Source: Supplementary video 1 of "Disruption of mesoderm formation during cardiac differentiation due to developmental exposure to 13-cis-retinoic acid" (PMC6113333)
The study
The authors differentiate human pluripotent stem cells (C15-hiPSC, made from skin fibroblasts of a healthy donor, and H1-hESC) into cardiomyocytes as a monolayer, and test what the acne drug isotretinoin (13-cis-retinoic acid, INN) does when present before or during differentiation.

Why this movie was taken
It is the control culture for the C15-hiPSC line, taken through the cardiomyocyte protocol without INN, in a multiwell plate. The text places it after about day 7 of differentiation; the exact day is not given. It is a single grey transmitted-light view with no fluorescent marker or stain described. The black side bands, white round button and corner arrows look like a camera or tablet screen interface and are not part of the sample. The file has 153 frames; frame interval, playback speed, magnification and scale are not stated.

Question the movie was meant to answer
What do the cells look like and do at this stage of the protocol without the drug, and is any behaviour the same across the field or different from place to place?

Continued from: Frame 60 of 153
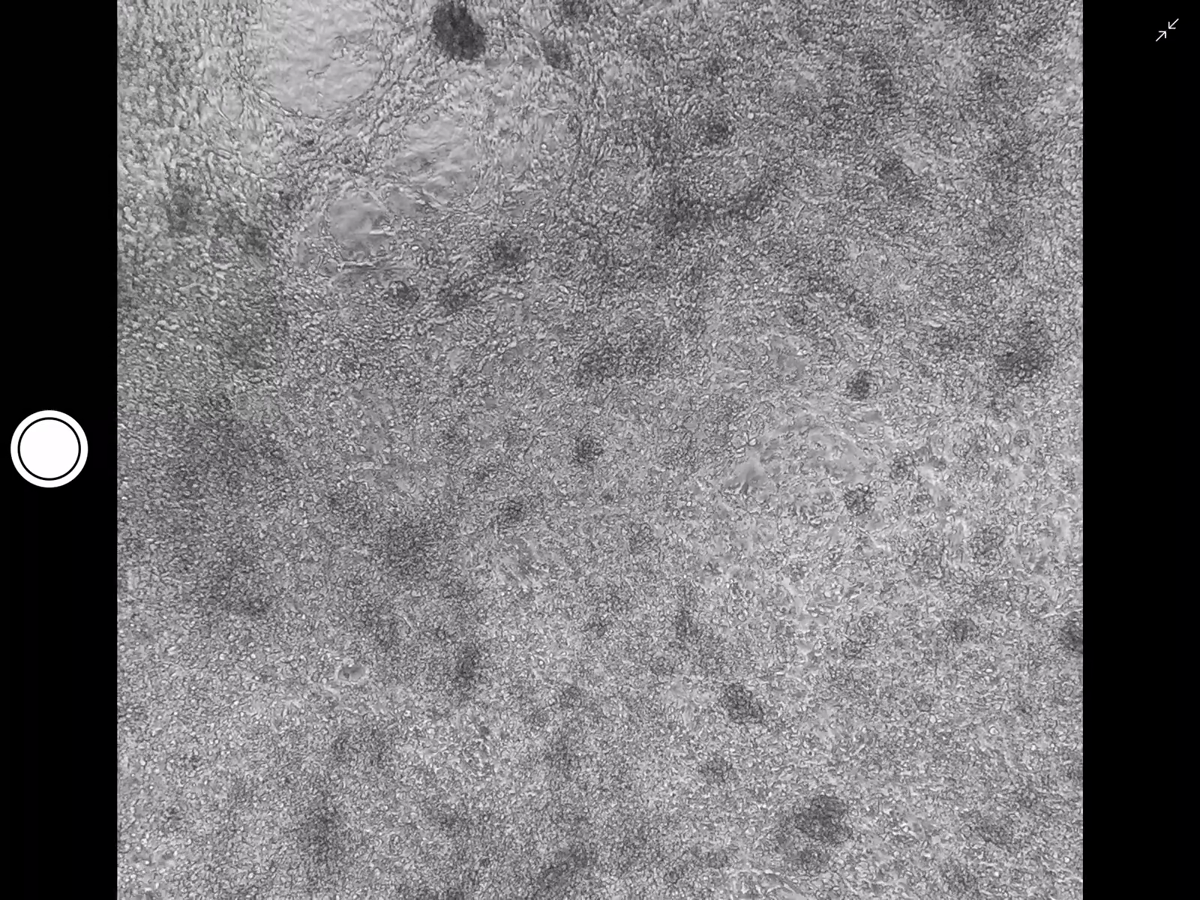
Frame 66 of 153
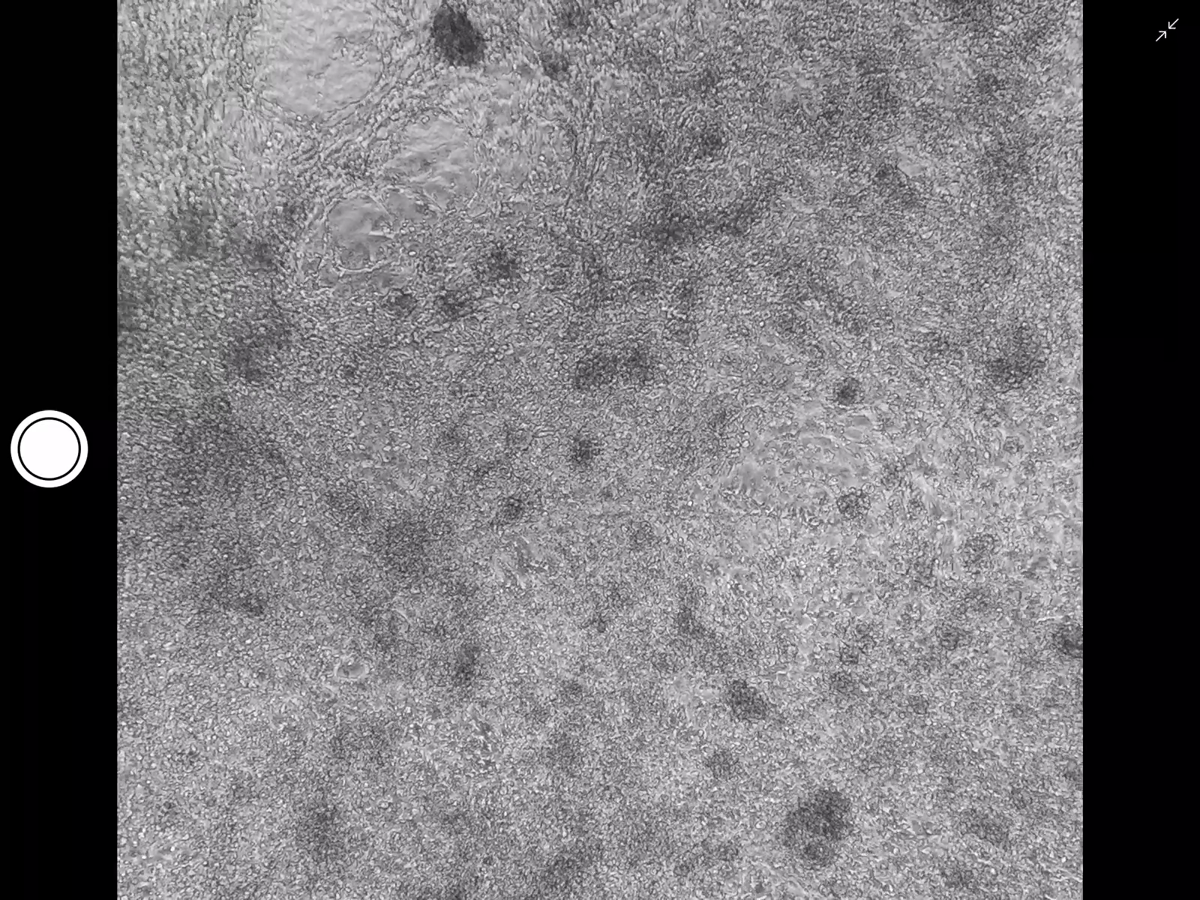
The contraction has again reached the packed cells beside the flat pockets, so the order of regions, not only the beating, now looks reproducible. From about frame 61 or 62 their clumps travel steadily deeper into the sheet. Two clumps flanking the smaller pocket close by roughly 6%, much as before, and the tissue there bunches into darker patches, as expected if cardiomyocytes are actively shortening. The large clump advances only slightly, and the strip beside it is stretched a little more.

Cells around the looser inner patch are drawn toward the centre, and the tissue between them and the dense clump beyond lengthens by about 2%. That clump lies ahead of the band and has not yet contracted, so it is probably being stretched. Behind the band, the dense flank and the central clumps have begun to drift back.

The pocket side again follows the far edge by roughly 10 to 12 frames within a cycle of about 35. This favours one repeating, spreading excitation over independent pacemakers, although mechanical pull could contribute to the delay.

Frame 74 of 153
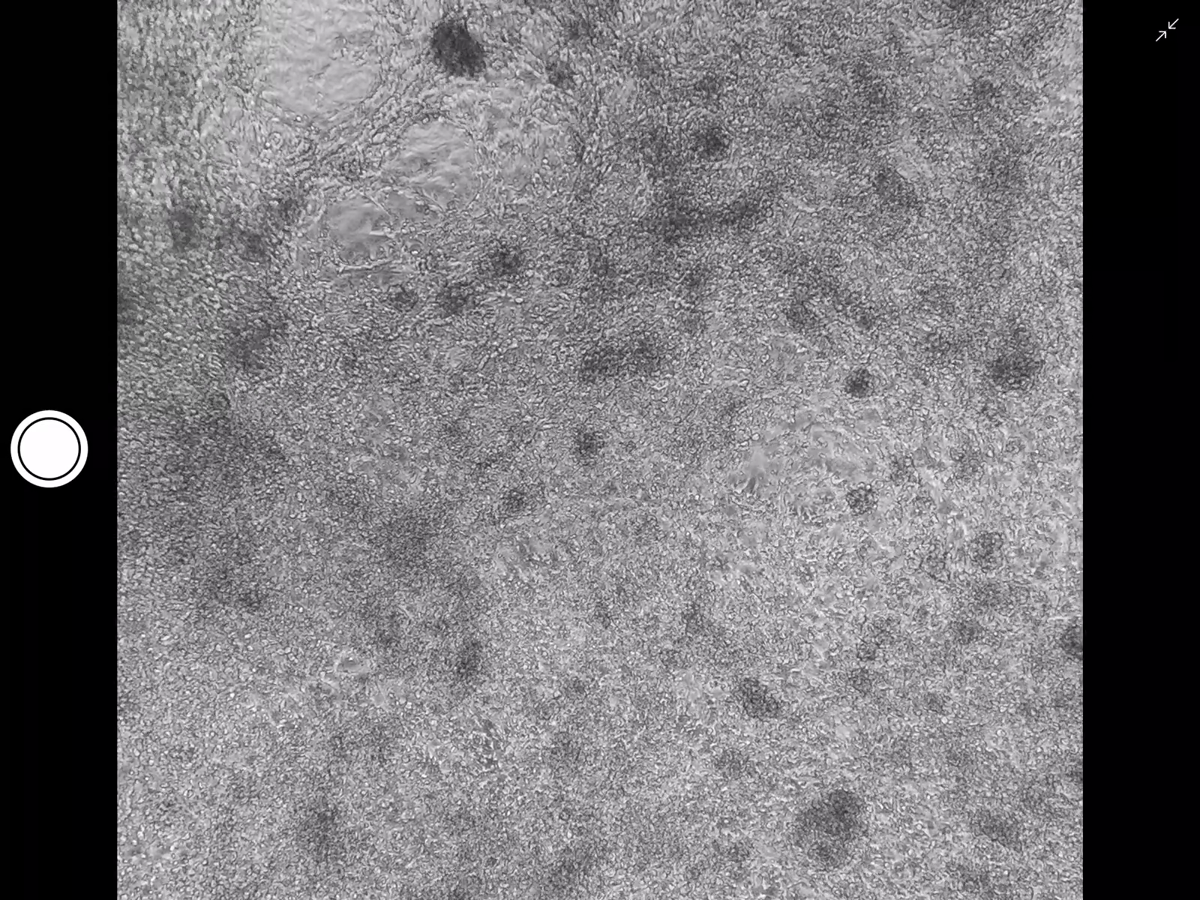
The thin-side cells now release tension while the contraction moves on to its last regions, the strip beside the large clump and the corner beyond the looser inner patch. The clumps flanking the smaller pocket spread apart again by roughly 5%, as expected if cardiomyocytes there are relaxing. The large clump moves into the sheet while the facing clumps recoil toward it, bringing that strip from stretched to about 1% shorter than rest.

Cells beside the looser inner patch move outward from about frame 67 or 68, and the dense clump beyond them darkens and compacts. The tissue between them shortens by about 9%, which again suggests active contraction after stretch. The far edge, the dense flank and the centre are relaxing.

This closing step came near frames 4 and 39 as well, so the whole sequence repeats every 35 frames or so. Such regularity makes independent drifting pacemakers unlikely. A steady pacemaker beyond the far edge is one guess; an impulse circling through tissue outside the view (re-entry) is another. Motion alone cannot separate them.

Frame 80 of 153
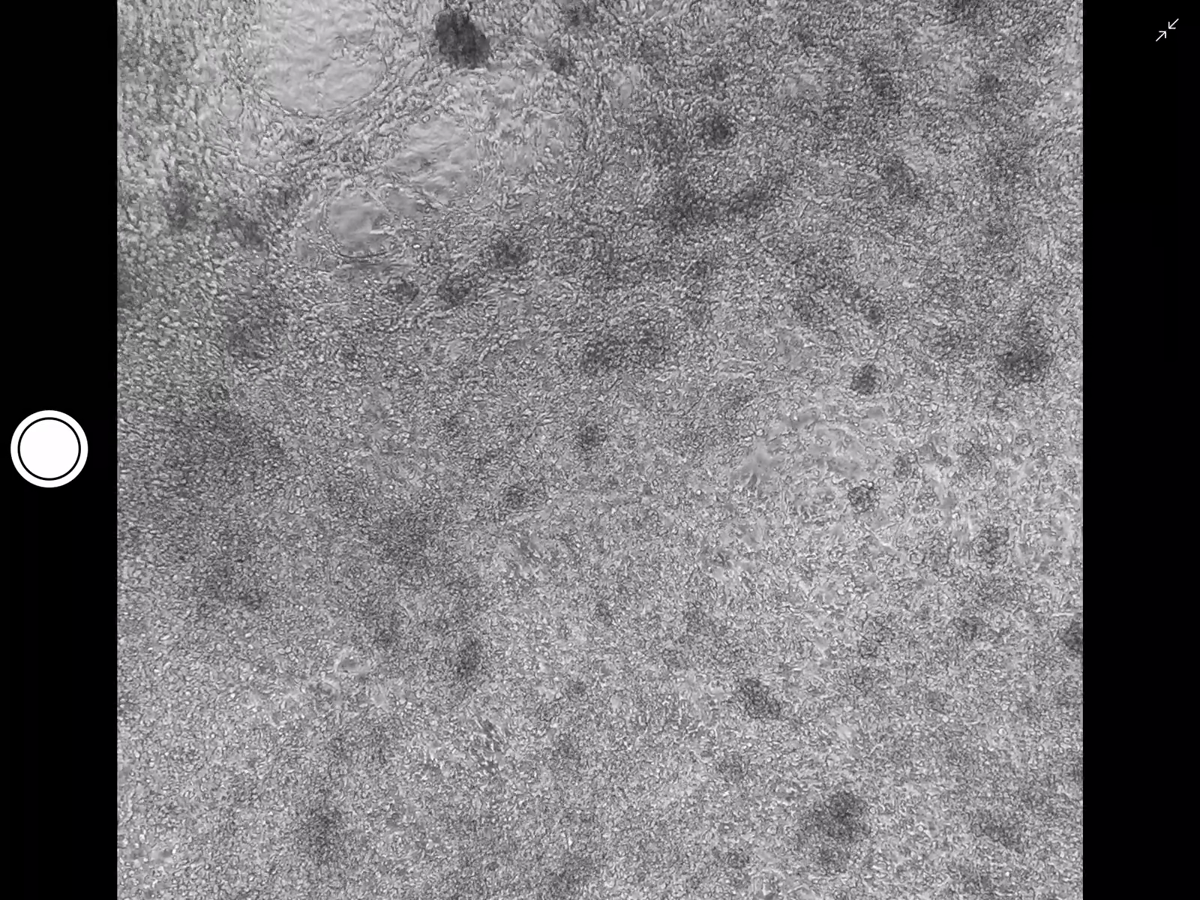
The sheet now passes from shortening into relaxation, and the recoil seen around frames 39 to 45 recurs about 35 frames later. The large clump, the central clumps and the cells around the smaller pocket all move outward, toward the thin side, while the smooth flat areas stay fixed.

The timing differs by region and follows the order of contraction. Cells at the looser inner patch stop by about frame 77, while the large clump is still travelling at frame 80. The corner beyond the patch, last to contract, is at its shortest near frame 78. The dense clump beyond the patch loosens, and the tissue between it and the patch lengthens by 3 to 4%, consistent with cardiomyocytes there letting go of tension. Clumps on either side of the smaller pocket also return almost to their resting spacing.

The strip beside the large clump moves as a block within about 1% of its resting length, so it is mainly carried by its recoiling neighbours. A relaxation order as fixed as the contraction order fits a fixed activation route, but cannot separate one pacemaker from re-entry.

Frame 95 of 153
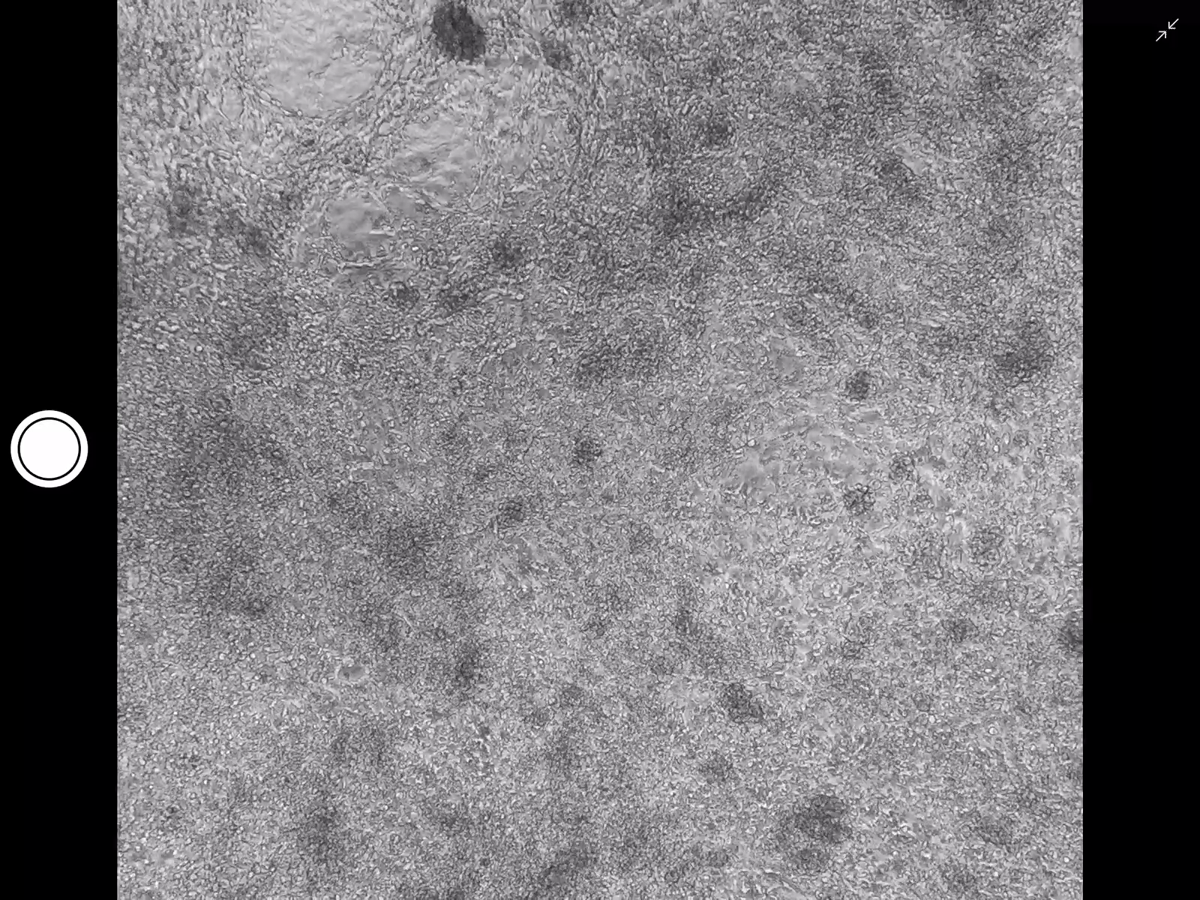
The sheet has rested and then begun its next beat, so cardiomyocytes are repeating a fixed contraction order. From frame 80 to about 84 the large clump finishes its outward recoil and nothing else is seen to shorten.

From about frame 84 cells at the far edge start to shorten. The band passes the lower dense flank and the central clumps by frame 95: tissue between the central and far-edge clumps is first stretched by about 3% and then closes to about 4% shorter than rest, bunching into darker patches. The dense flank is pulled and shortens with it. The strip beside the large clump lengthens by about 4%, stretched ahead of the band, and packed cells around the smaller pocket are only starting to shift.

Far-edge onsets near frames 15, 49 and 84 keep the cycle at about 35 frames, favouring a steady trigger. Each beat enters from the same side and leaves by the opposite corner, followed by several frames without visible shortening, so re-entry would need a return path outside this field.

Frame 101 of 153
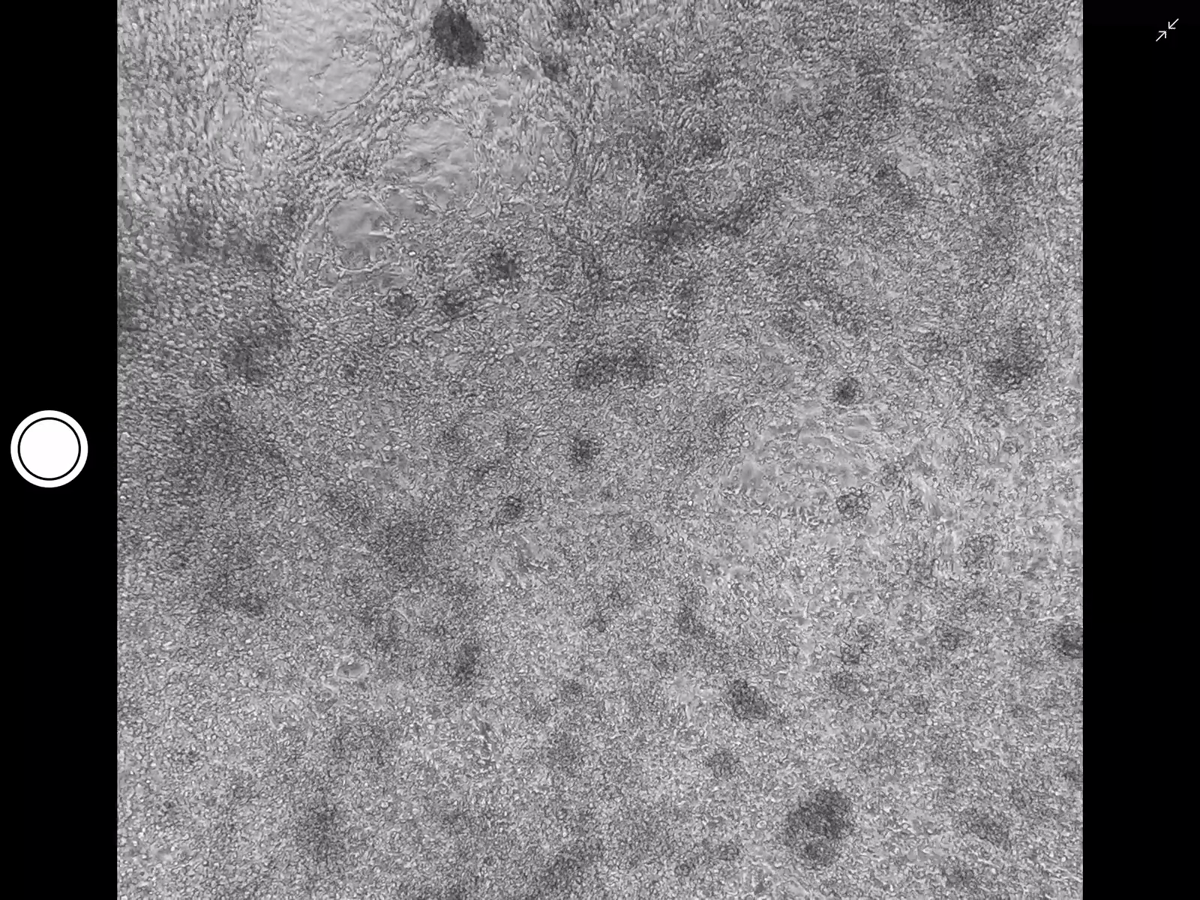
The contraction reaches the packed cells beside the flat pockets for the third time, so the delay between regions is a stable property of this sheet. Clumps on both sides of the smaller pocket travel deeper into the sheet, more clearly from about frame 98 on, and close on each other by roughly 6%. Just inside them, looser tissue gathers into dark, compact patches, as expected if cardiomyocytes there are shortening and thickening rather than only being dragged. The large clump advances much less than the clumps facing it, so the strip between them lengthens by a further 1 to 2%, probably under passive stretch.

Behind the band, the dense flank and the central clumps have passed their peak and drift back, and the far edge is relaxing.

The pocket side again trails the far edge by about 10 to 12 frames within the roughly 35-frame cycle. This favours a repeated, delayed electrical route over independent pacemakers, but stretch from tissue that contracted earlier could help trigger or shape the response. The pocket-side cells themselves have not yet recoiled.

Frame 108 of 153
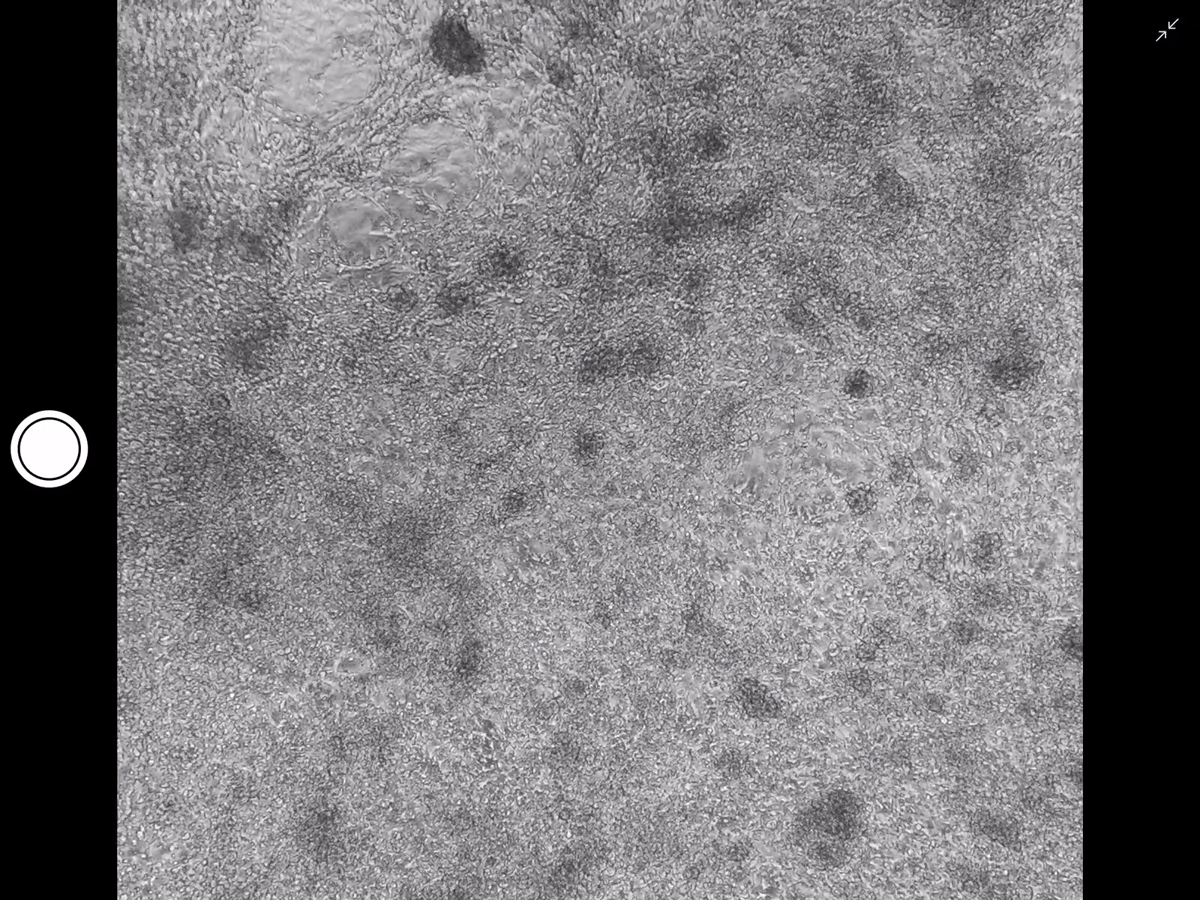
The contraction leaves the thin side and finishes in the strip beside the large clump and the corner beyond the looser inner patch, as in every earlier beat. From about frame 103 cells beside the patch move steadily outward, while the dense clump beyond it compacts and darkens. The tissue between them goes from stretched to shortened, closing by about 8%, again pointing to active shortening there. The large clump advances into the sheet and the facing clumps recoil toward it, closing that strip by about 5%, much of it release of stretch. The pocket-flanking clumps have already spread by about 4%, so relaxation there is well under way.

These regions follow the pocket side directly, without a pause, because they lie further along the same route. Each part of the sheet shortens once per cycle of about 35 frames, and its turn depends on where it lies between the far edge and this corner. That fits one excitation spreading along a stable path better than separate groups firing in alternation, though motion cannot show the electrical signal itself.

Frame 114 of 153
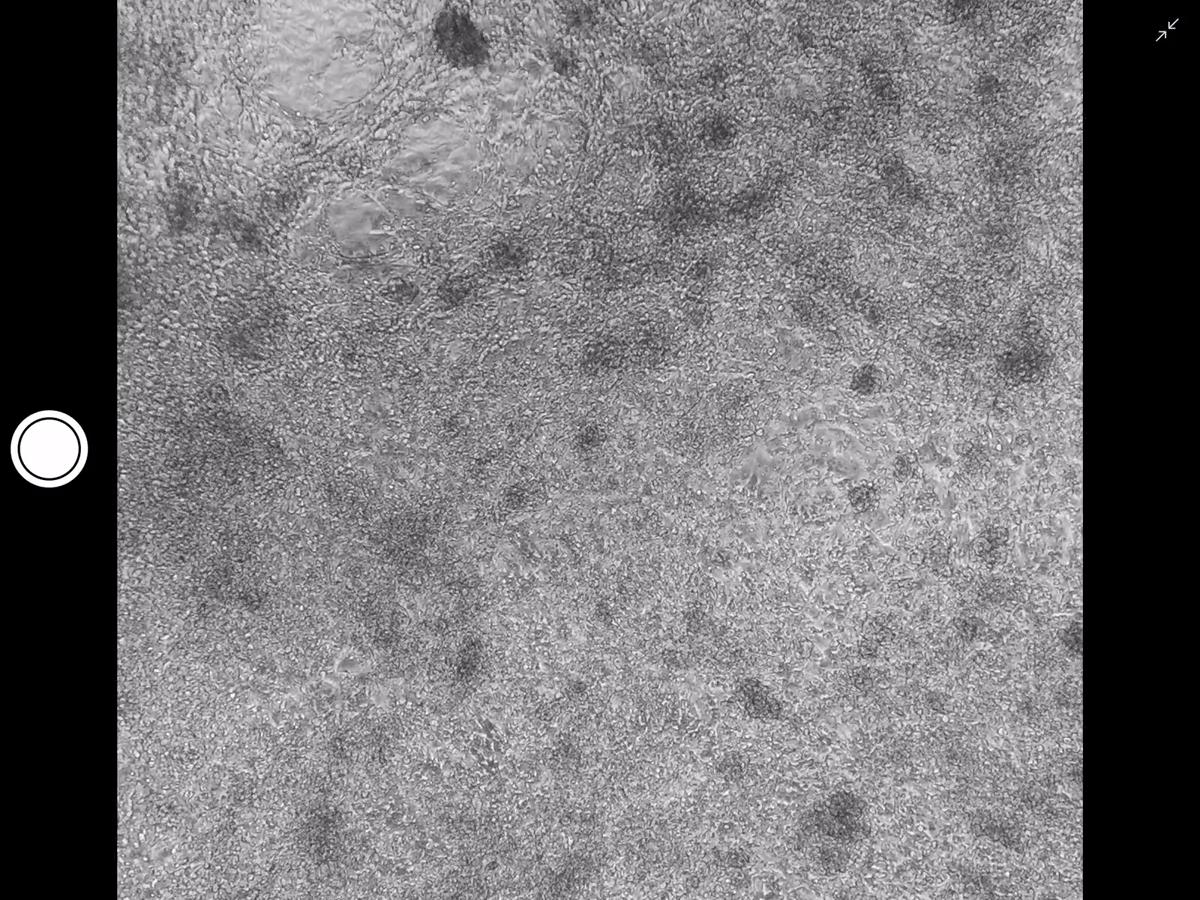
The sheet swings from shortening into recoil, repeating the step seen around frames 39 to 45 and 74 to 80, so relaxation order is as stable as contraction order. The large clump and the clumps facing it move outward together, while the smooth flat areas stay fixed. The strip between them keeps its length to within about 1%, as expected of tissue carried along by its neighbours.

Cells at the looser inner patch have stopped by about frame 111, while the dense clump beyond it keeps moving outward to frame 114. The tissue between them lengthens by roughly 3%, probably because cardiomyocytes there have begun to release tension, and the corner behind them passes its shortest point near frame 112. Clumps flanking the smaller pocket spread by a further 2 to 3%, to almost their resting spacing.

Recurrence of this sequence after about 35 frames supports a regular trigger acting on tissue with fixed coupling and stiffness. It does not reveal whether the trigger is a pacemaker or re-entry.

